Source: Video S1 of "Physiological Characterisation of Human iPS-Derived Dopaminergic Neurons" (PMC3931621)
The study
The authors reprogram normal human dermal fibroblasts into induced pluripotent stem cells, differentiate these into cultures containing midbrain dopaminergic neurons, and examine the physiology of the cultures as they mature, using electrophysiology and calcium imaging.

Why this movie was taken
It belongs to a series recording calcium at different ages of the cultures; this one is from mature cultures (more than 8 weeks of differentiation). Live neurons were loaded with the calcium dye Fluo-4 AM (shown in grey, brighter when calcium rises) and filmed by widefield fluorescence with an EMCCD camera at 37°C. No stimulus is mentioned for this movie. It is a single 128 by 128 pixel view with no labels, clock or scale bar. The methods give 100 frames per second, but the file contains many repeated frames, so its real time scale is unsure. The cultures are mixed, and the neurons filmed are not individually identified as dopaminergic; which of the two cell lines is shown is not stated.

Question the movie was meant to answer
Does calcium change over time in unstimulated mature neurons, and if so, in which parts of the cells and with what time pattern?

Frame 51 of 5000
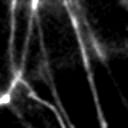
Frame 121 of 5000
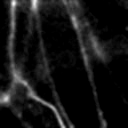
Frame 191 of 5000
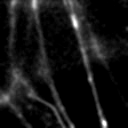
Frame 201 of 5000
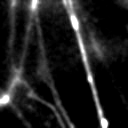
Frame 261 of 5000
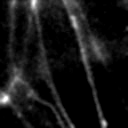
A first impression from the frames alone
One apparent neurite carries two calcium records, and the smooth one follows the body's path. Seen: with body events (388, 613) the shaft brightens evenly; with other events (172, 649, 2081, 2584) fixed swellings dominate, and near the ends the two patterns sit slightly side by side. The notes' count gives 21 of 23 isolated smooth-strand rises within 18 frames of a rise in the body's process, against about 8 expected by chance. Inference: two tightly fasciculated neurites, the smooth one probably a branch of the body's neuron that returns through the view by another route. The two strands keep separate activity despite lying side by side, which argues against strong local coupling between them. Electrical or synaptic coupling of two cells to explain the smooth strand remains possible.

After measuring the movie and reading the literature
One apparent nerve fibre is probably two
In one movie, what looks like a single long nerve fibre carries two side-by-side calcium records that fire at different times, and one of them usually fires together with a cell body across the view, perhaps because it is a branch of that cell.

The long neurite on the right of this single movie looks like one fibre but carries two calcium records. When the bright body at the left edge fires, the shaft brightens fairly evenly; at other times three fixed swellings flare. Onset profiles of the two kinds are anticorrelated (-0.35), and two components describe nearly everything that three do. The strongest evidence is position: added light lies left of the line in 15 of 15 measurable arm events (17 isolated) and in only 1 of 11 isolated swelling events. Two neurites side by side explain this best.

Faint beads also creep along the line while the large swellings stay. I first took this as sliding of the two fibres. The test went against it: the lower bead brightens above its flanks in both kinds of event (13/17 and 10/11), so it is not assigned to either fibre.

The even strand usually follows the body. Its onsets correlate 0.71 with the body's arm (0.69 held out), against 0.07 for the swelling strand (0.17 held out). Of 13 isolated even-strand rises, 11 match an arm rise where 3.4 are expected. But 8 of 29 arm rises lack a detected partner, amplitudes correlate only 0.38, and 3 of 17 isolated arm events show no clear shaft rise. A returning branch of the same neuron is the simplest reading (about 65%). Two synchronised cells remain possible; the deciding tests, a filled cell and blockers, cannot be done here.

The strands show little common activity (0.19). A small negative partial correlation of the swelling strand with the arm (-0.22) means strict independence is not shown; strong mutual driving is unlikely, weaker influence is untested.

The paper does not mention separate strands in the passages read, but it plots one. In Figure 5, 20 of 21 peaks of the 'Processes' trace fall on peaks of the upper swelling; none of 200 shuffles came close. Its scale bar then gives 100 frames per second, as in the Methods. So the published process trace comes from the strand not linked to the visible body.

Axons zipping together in culture and grouping neurites by correlated activity are known. What is new is this one case, useful as a caution: a region on one apparent neurite may mix two fibres, and need not belong to the body beside it.

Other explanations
(a) One fibre with swelling-local events and whole-shaft events: against it are the lateral split (15/15 vs 1/11) and the lack of coupling of swelling events to the body. The drifting beads do not help to exclude it, since they light with both event kinds. About 6%.

(b) Two synchronised cells (synapse, gap junction, common drive): same coincidence at this sampling; missed events and weak amplitude match fit it. About 30%.

(c) Scatter, display scaling, global brightness: middle neurite 0.04, background 0.14, narrow line in the map. About 1%. A weak haze is real: gap background and out-of-focus patch 0.3-0.4 with arm/body; the top-right corner follows the body at 0.71, so another part of this neuron or a coupled cell may lie there.

(d) Stage jump at 388: shifts differ by quadrant (about 0.15 left, 0.4-0.8 right), so not rigid. Local neurite movement does occur, but it would not put 15/15 arm events left and 10/11 swelling events right.

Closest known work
Nearest opened: PMC12121936 (keyword passages read). It groups separate axon ROIs as one neuron by high zero-lag calcium correlation (thresholds 0.7-0.8), in vivo two-photon. Same logic; differs in system and in not treating two neurites within one line. My 0.71 is of onset differences, so those thresholds do not carry over.

PMC5478281 (opened, introduction and first results; keywords): cultured mouse olfactory axons zip together along their shafts. Same anatomy; no calcium passage found.

PMC3931621 (source, opened): plots the swelling strand only.

Openings only: PMC5871355 and PMC10515957 (demixing overlapping neurons), PMC12613839 and PMC11970907 (ephaptic coupling), PMC4046268 (dopaminergic axons beside GAD65 axons).

Left as new: this one case in human iPSC-derived neurons, and that the published process trace is from the strand not linked to the visible body.

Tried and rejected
Claim that the strands slide past each other with the drifting beads on the smooth one: withdrawn, because the tested bead lights with both event kinds (13/17 and 10/11); organelle or varicosity movement in either fibre is possible. Raw-pixel NMF (47/65/76/80% for 1-4 components) followed drift; replaced by onset profiles. Event threshold of 3.5 MAD gave only 4 smooth events. First lateral measure was mixed: the 631 measurement fell on a swelling event and 2125 was noisy; repeated on all isolated events (a check stopped on missing values after the held-out results). Template circularity: template-free shaft rows vs arm 0.64, swelling rows 0.27; held-out 0.69 vs 0.17. Lag as a direction test: sampling too coarse.

